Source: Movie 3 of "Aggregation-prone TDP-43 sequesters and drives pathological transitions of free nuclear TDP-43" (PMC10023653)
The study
TDP-43 is a mainly nuclear RNA-binding protein that aggregates in ALS and FTD. The authors tagged endogenous TDP-43 by CRISPR in human HEK293T cells and test how disease-related stress and mutant TDP-43 affect it.

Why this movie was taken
To measure fluorescence recovery after photobleaching (FRAP) in live TARDBP-mCherry cells over-expressing acetylation-mimicking (2KQ) TDP-43-GFP. The signal shown is endogenous TDP-43-mCherry, pseudocoloured from dark/purple (low) to yellow/white (high); GFP is not shown. Four labelled panels: top, cytoplasmic inclusions made by ∆NLS/2KQ (nuclear localisation signal disrupted), bleached completely (left) or partially (right); bottom, a nuclear inclusion (left) and nuclear anisosomes (right; spherical shell-like assemblies), both made by 2KQ. The circle marks the bleached region (about 2.5 µm; full laser power for about 3 s, after three baseline images). Printed clock 0 to 120.08 s; whether its zero precedes the bleach is not stated. Scale bars 5 µm.

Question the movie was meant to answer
Does endogenous TDP-43 fluorescence return after bleaching in each type of assembly, and if so how much and how fast?

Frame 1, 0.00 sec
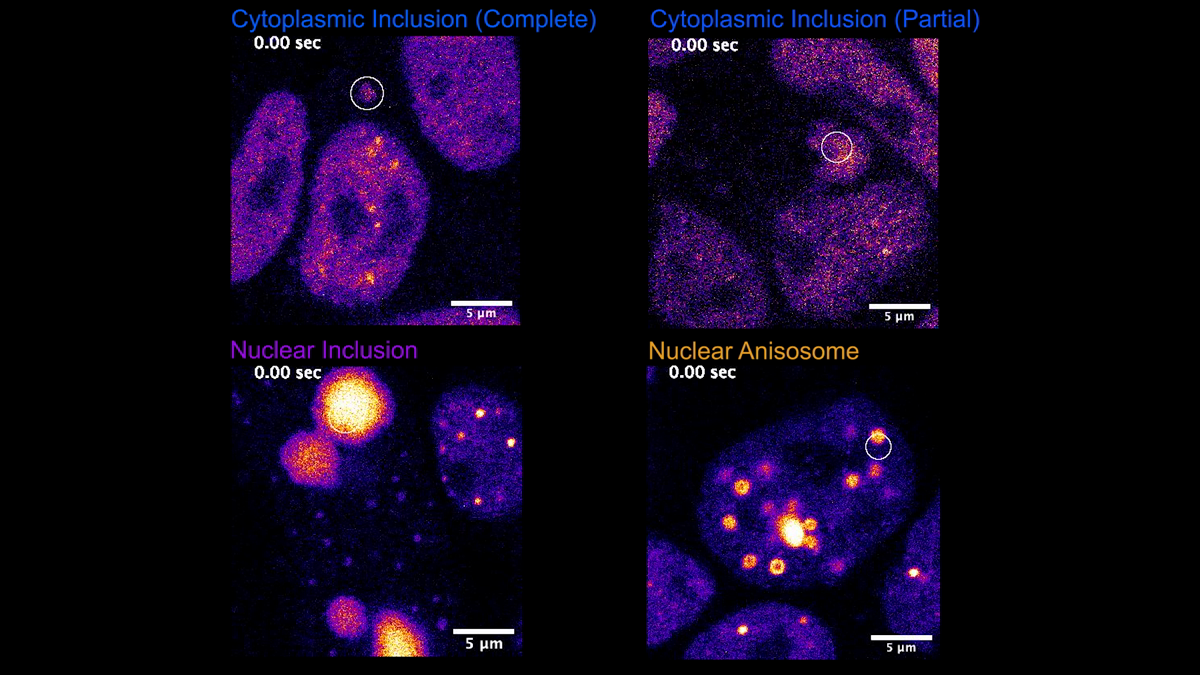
TDP-43 normally works in the nucleus, binding RNA and regulating splicing while it exchanges between transient complexes. Here the neighbouring nuclei show that baseline: endogenous TDP-43-mCherry fills the nucleoplasm, is sparse in dark areas that are probably nucleoli, and gathers in a few brighter foci. From other work, acetylation-mimicking 2KQ substitutions weaken RNA binding, which frees TDP-43 to self-associate, and disrupting the localisation signal moves that process to the cytoplasm.

Because only endogenous protein is displayed, its signal within the assemblies shows that the mutant has drawn in the cell's own TDP-43. The cytoplasmic inclusions hold modest amounts, with nearby nuclei still well filled. The nuclear inclusions are far more concentrated, and the space around them holds little diffuse signal, consistent with depletion of the soluble pool. Several anisosomes have bright rims and dimmer centres, as expected of a shell around a TDP-43-poor core.

Bleaching will test whether this recruited protein can move. Recovery after complete bleaching requires exchange with the surroundings; after partial bleaching, unbleached molecules could also mix in from within the same inclusion. The circled targets still carry signal, most clearly the nuclear inclusion, so this is probably the pre-bleach state. Nothing yet reveals whether these assemblies are fluid or solid.

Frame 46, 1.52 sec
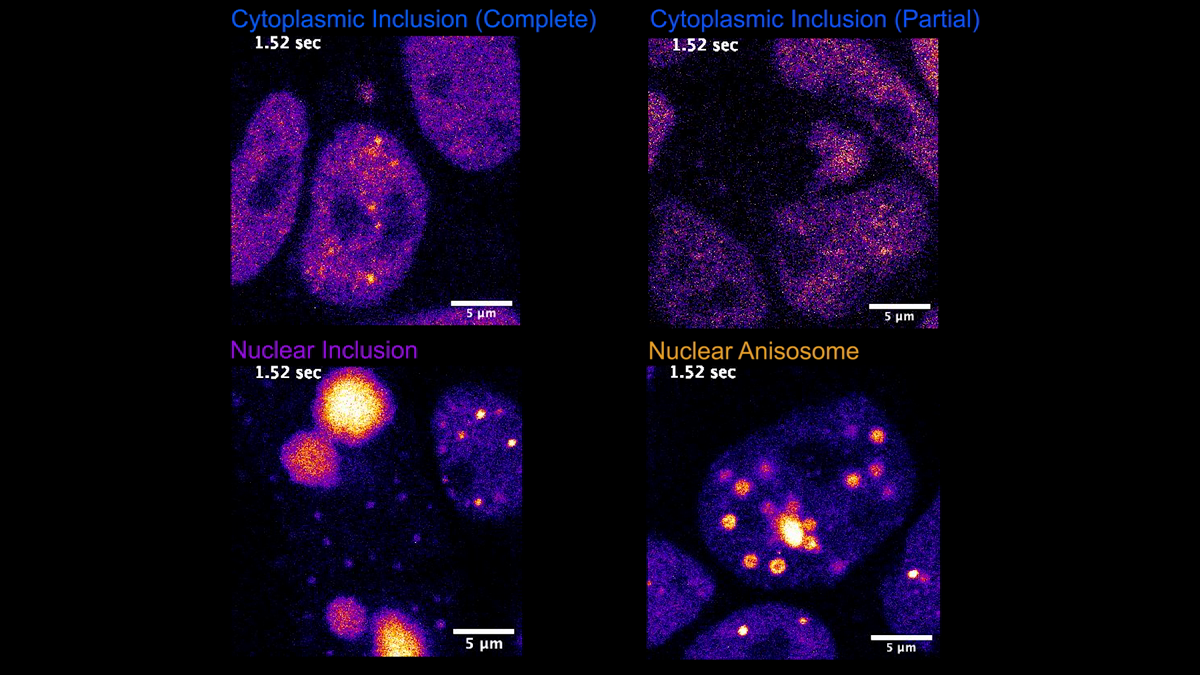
The system is still at steady state. All four targets keep their endogenous TDP-43 signal: the small cytoplasmic inclusion is still visible, the larger one has no new dark zone beyond its uneven outline, and the nuclear inclusion and the circled anisosome stay bright. This supports the earlier reading that the bleach has not yet happened, so these are probably baseline images.

Constant brightness does not mean the molecules are still. TDP-43 could be entering and leaving each assembly at equal rates, or be locked in place, and both would look the same until one population is bleached. The assemblies also hold their positions, with no fusion or visible growth over 1.5 s, so any later drop in the targets should reflect bleaching rather than drift.

The anisosome sat at the edge of its marked circle, so if the bleach follows that outline, part of its shell may escape and supply unbleached protein.

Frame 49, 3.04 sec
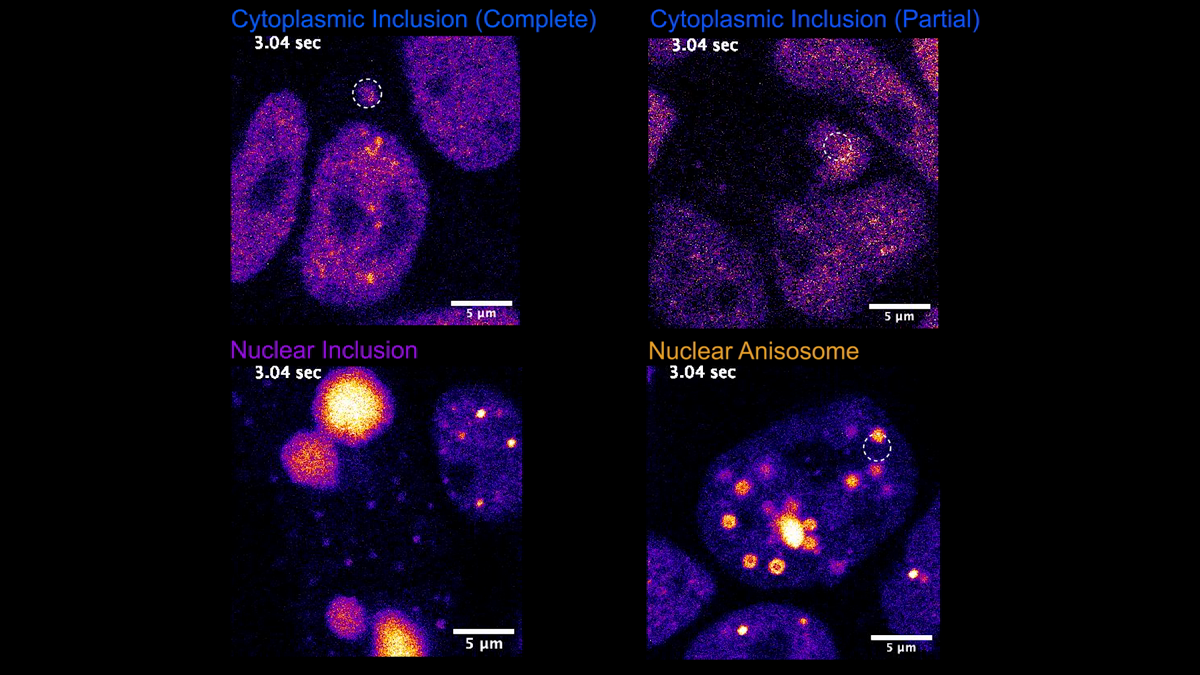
The assemblies are still holding their endogenous TDP-43, and no target shows a convincing bleach. The small cytoplasmic inclusion keeps its signal inside the circle, the larger one has no dark hole where the circle overlaps its brighter core, and the nuclear inclusions are unchanged. With the frames at 0 and 1.52 s, this fits the third baseline image, so the roughly 3 s bleach probably comes next.

The circles show what each test can report. One encloses the whole small inclusion, leaving only a sparse cytoplasmic pool to refill it. The other covers part of the larger inclusion, leaving unbleached neighbours that could mix in if the material is fluid. The anisosome circle again catches only the lower edge of its target and mostly covers nucleoplasm, so its recovery could blend shell exchange with fast-diffusing soluble TDP-43.

Small foci around the nuclear inclusions shift or fade slightly, perhaps by drifting through the focal plane, while the large inclusions stay put.

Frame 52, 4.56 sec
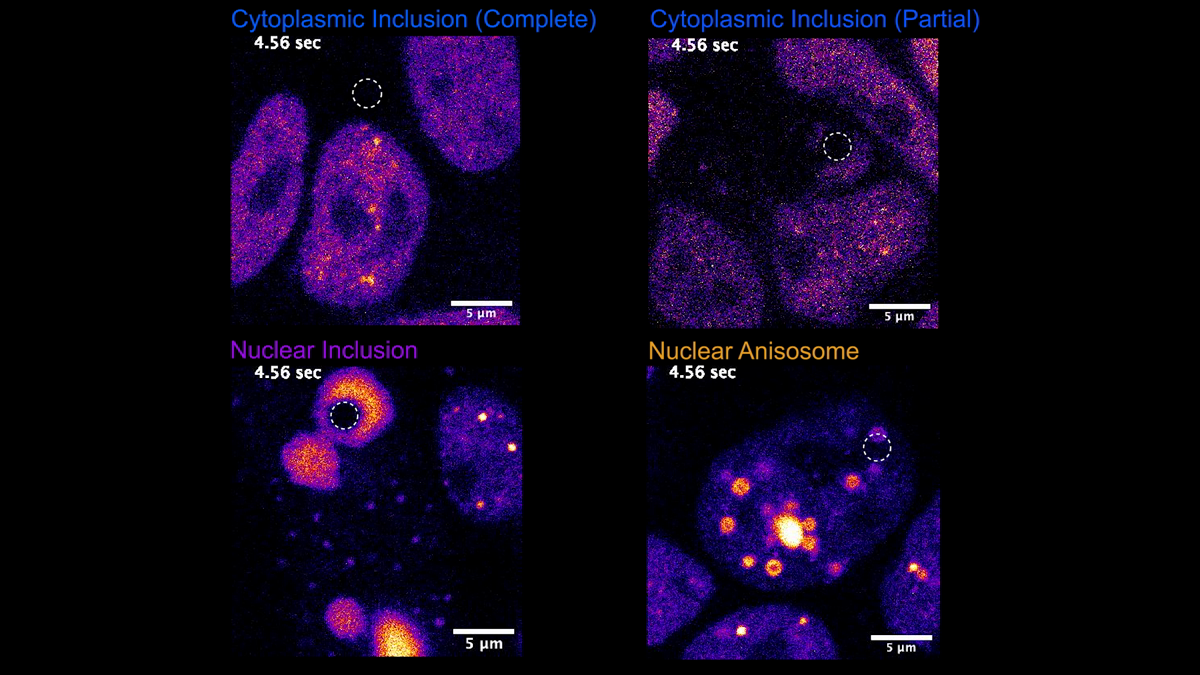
The bleach has now destroyed mCherry fluorescence in the targets, splitting endogenous TDP-43 into visible and dark populations; the protein itself is presumably still there. This confirms 3.04 s as the last baseline. The printed clock advances only 1.52 s, so it probably leaves out at least part of the roughly 3 s bleach.

The small cytoplasmic inclusion has almost vanished. The larger one is dark inside the circle and its surround has also lost a third or more of its signal. The nuclear inclusion has a sharply defined hole, so its TDP-43 has not mixed fast enough to refill it. Its remaining crescent is also dimmer, especially near the hole, whereas the adjoining inclusion is little changed.

The anisosome at the circle's edge has lost more than half of its signal above the nucleoplasm, including the part of its shell outside the circle. Anisosomes wholly outside the circle dim at the same moment: two or three within about 2-4 µm lose roughly half, and another loses less. Light spreading beyond the circle explains all of these losses most simply, although TDP-43 passing through the beam during the bleach could add to them. Anisosomes on the far side of the nucleus stay bright, leaving a source of unbleached protein.

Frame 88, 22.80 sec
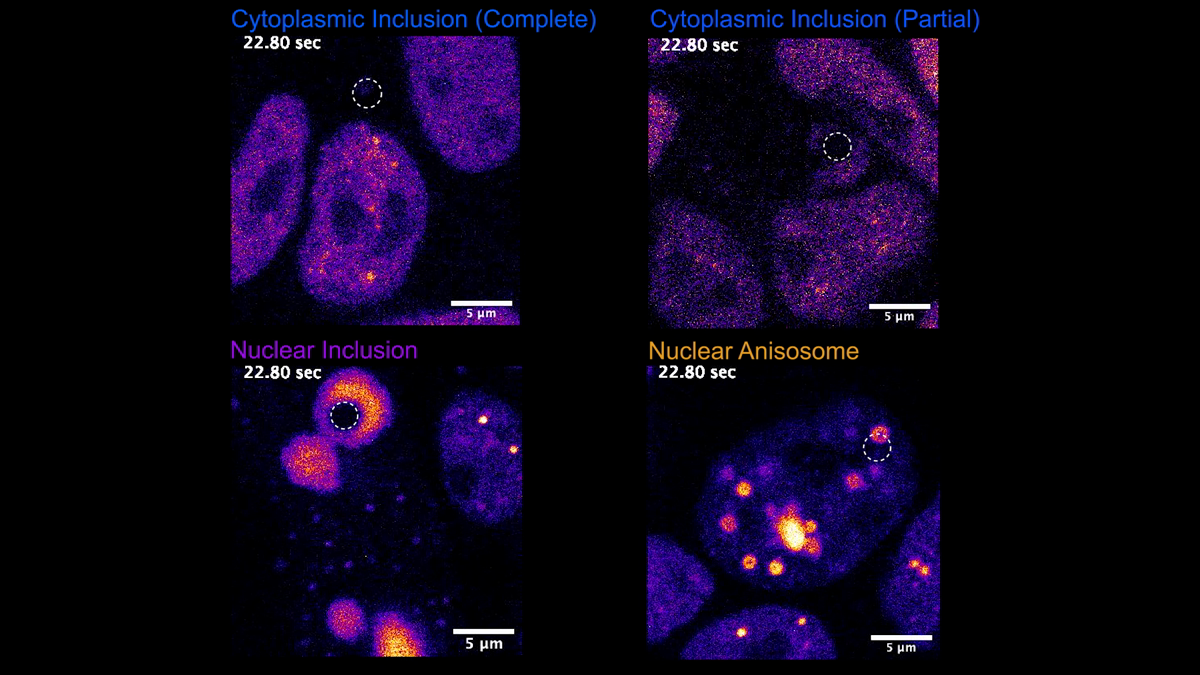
Endogenous TDP-43 is rapidly re-entering the bleached anisosome, whereas in the nuclear inclusion it is essentially locked in place. The anisosome is already brighter by about 3 s after the first post-bleach image, is halfway back within about 10 s, and by 22.80 s shows a full ring with roughly its pre-bleach total signal. Because the whole body brightens, mixing within it cannot be the only source; unbleached molecules are probably arriving from the nucleoplasm, as shown for 2KQ anisosomes in other cells [PMC13553071]. Its ring also looks wider than before the bleach, so a more central section may exaggerate the gain. The partly bleached anisosome on the other side of the circle hardly brightens; it may be leaving the focal plane or exchanging more slowly.

The nuclear inclusion keeps a sharp-edged hole beside a bright reservoir, and its crescent's gradient has not evened out. Lack of supply cannot explain this, so its TDP-43 is probably held by a dense, solid-like network. The partly bleached cytoplasmic inclusion also stays dark inside the circle despite the signal left around it. In the completely bleached case, a faint body of similar size reappears by about 12 s and drifts toward the circle's edge, away from the nearest nucleus. It is probably the same inclusion, with roughly a third of its original signal, so a small fraction of its TDP-43 may be exchangeable.

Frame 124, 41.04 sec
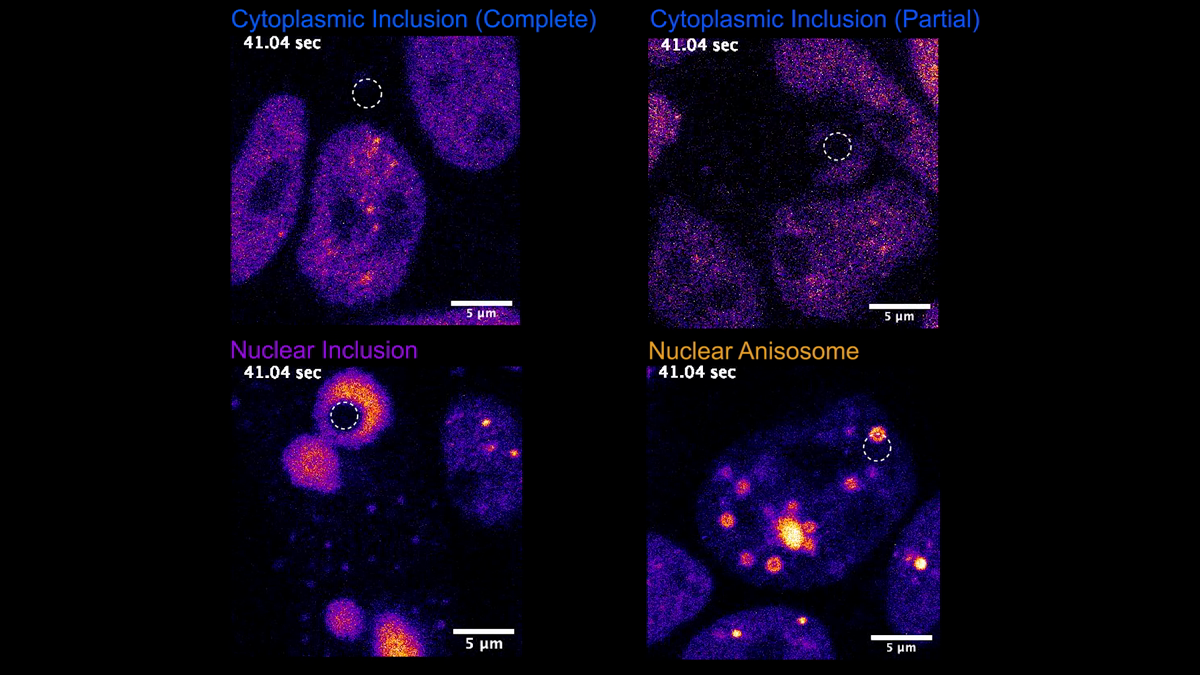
Exchange has now refilled the bleached anisosome. Its total TDP-43-mCherry signal levels off at about 25-30 s, somewhat above its pre-bleach share of the nuclear signal. The overshoot shows that recovery is not the only contribution. From about 32 s the body looks smaller, brighter and at times filled, which fits a section moving away from the middle of a spherical shell rather than more protein arriving. It now matches or outshines most of its separate neighbours. The levelling-off fits bleached and unbleached protein approaching equilibrium, but movement through the focal plane blurs the exact extent of recovery.

In an adjacent nucleus, one of two close foci dims while the other brightens. Both remain separately visible, so they have not fused; they are probably moving through the focal plane, though TDP-43 passing between them cannot be excluded.

The nuclear inclusion's hole stays sharp and its crescent uneven, extending the evidence for immobile protein. The partly bleached cytoplasmic inclusion regains only about a tenth of its original signal inside the circle. The faint body that reappeared in the completely bleached case persists, now across the circle's edge and about 1 µm from where the inclusion began, without further clear gain. The fixed circle therefore misses part of its small return.

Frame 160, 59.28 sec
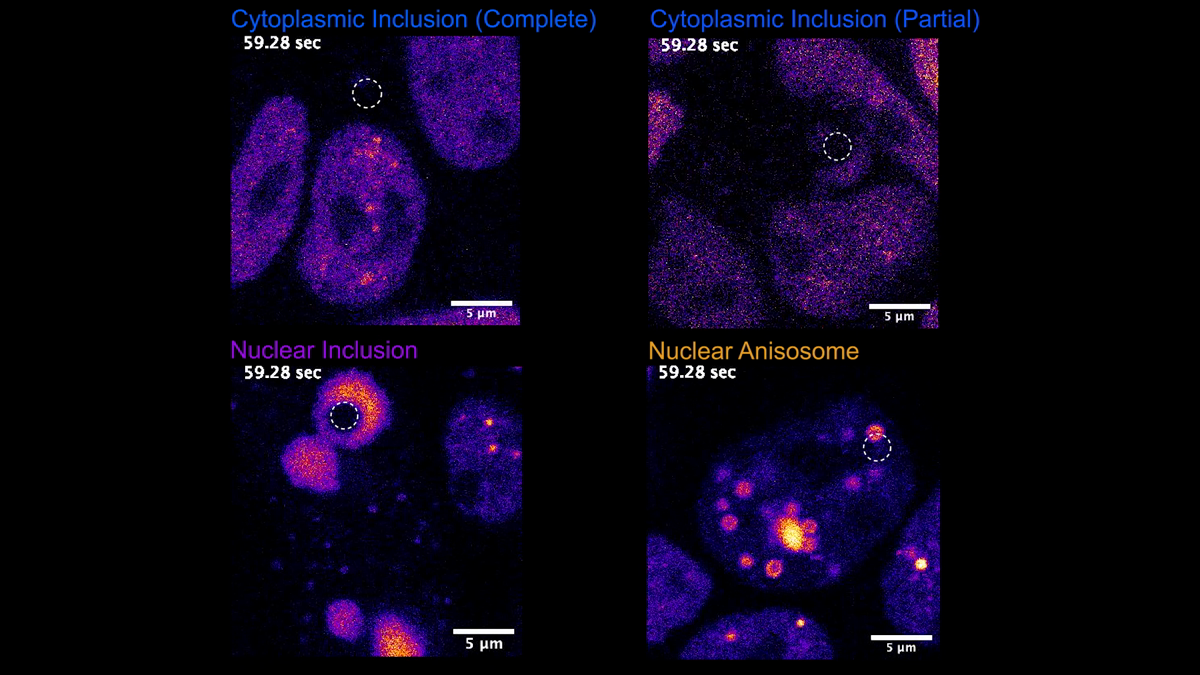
The anisosome appears to have reached exchange equilibrium: bleached and unbleached TDP-43 have probably mixed through the shell and nucleoplasm, so continued traffic no longer changes its share of the nuclear signal. The anisosome and the whole nucleus dim slowly together, as expected if repeated imaging bleaches mCherry everywhere, so the plateau is relative to the surroundings. Its shell again shows as a ring with a dimmer centre. Its apparent width changes back and forth without sustained growth, so recovery looks like turnover. One separate neighbour dims while a small body near the opposite nuclear edge becomes clearer, more likely movement through the focal plane than transfer between them.

The anisosomes touching the large bright body keep their separate outlines, so contact does not lead to coalescence on this timescale, even though the one tested exchanges molecules. In the adjacent nucleus, the fainter focus still lies beside the bright one.

The nuclear inclusion's hole is still sharp nearly a minute into the record, and the partly bleached cytoplasmic inclusion stays dark inside the circle. The faint cytoplasmic body at the edge of the other circle persists at a similar level. That widens the contrast: the anisosome has refilled, the nuclear inclusion shows no detectable exchange, and the cytoplasmic ones show little.

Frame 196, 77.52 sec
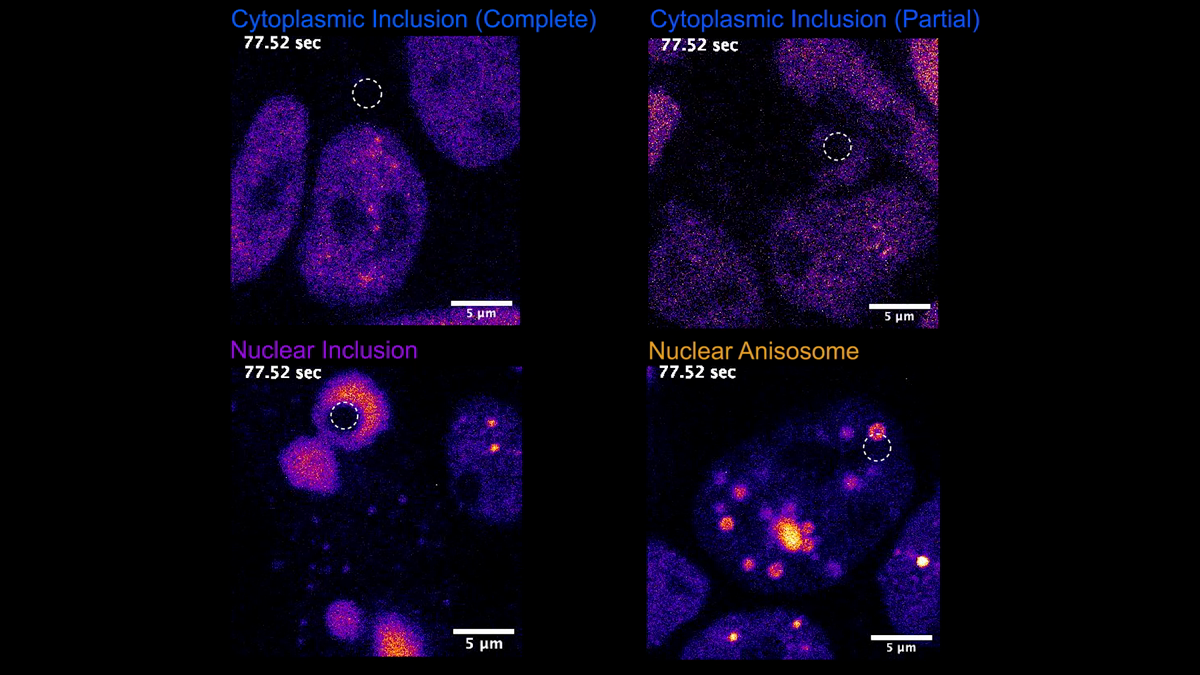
The anisosome's shell stays at its relative plateau while individual TDP-43 molecules presumably keep entering and leaving. It remains a ring around a dimmer centre and dims only in step with its nucleus, without sustained growth. Several neighbours shrink slightly and change from clear rings to more filled discs. That is what a spherical shell would show when sectioned away from its equator, so slow movement through the focal plane is more likely than core filling. The fainter focus in the adjacent nucleus sinks almost into the nucleoplasmic signal, which fits the same kind of movement.

The nuclear inclusion's hole keeps its sharp border more than 70 s after the first post-bleach image, roughly three times as long as the anisosome needed to level off. Both assemblies are nuclear and made by 2KQ, so neither the compartment nor the mutation alone sets TDP-43 mobility; packing within each assembly probably matters, perhaps shaped by expression level or age. The partly bleached cytoplasmic inclusion gains nothing further inside the circle, and its faint surround does not spread inward. The faint body at the edge of the other circle neither builds up nor disappears.

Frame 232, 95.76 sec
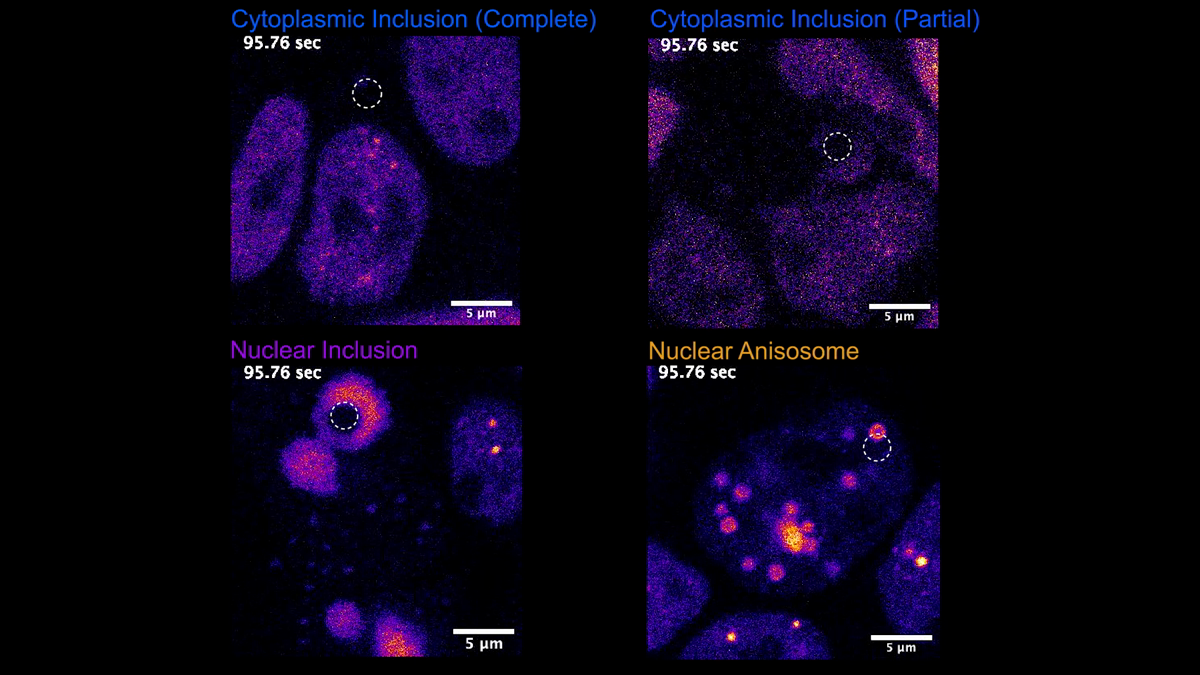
Exchange in the bleached anisosome remains at its relative plateau: its shell still surrounds a dimmer centre and keeps its share of the slowly fading nuclear signal, so TDP-43 entering and leaving is probably balanced. The other anisosomes in that nucleus change in opposite directions. One near the opposite nuclear edge and one touching the large bright body become more distinct, while several others dim by more than the nucleus does. Imaging bleach or a nucleus-wide change in soluble TDP-43 should push them the same way, so these bodies are more likely moving individually through the focal plane, although local transfer cannot be excluded. The faint focus in the adjacent nucleus becomes clear again beside its brighter partner, showing that the two are still separate. Anisosomes touching the large body still keep separate outlines.

The nuclear inclusion's hole remains sharp about 90 s after the first post-bleach image, and its crescent keeps its gradient once the inclusion's slow drift is allowed for, so even short-range mixing is undetectable. The partly bleached cytoplasmic inclusion stays dark inside a faint rim that was itself dimmed by the bleach. Protein is still close by, which points to immobility, though the weak signal limits sensitivity. In the completely bleached case the faint body persists at the circle's edge.

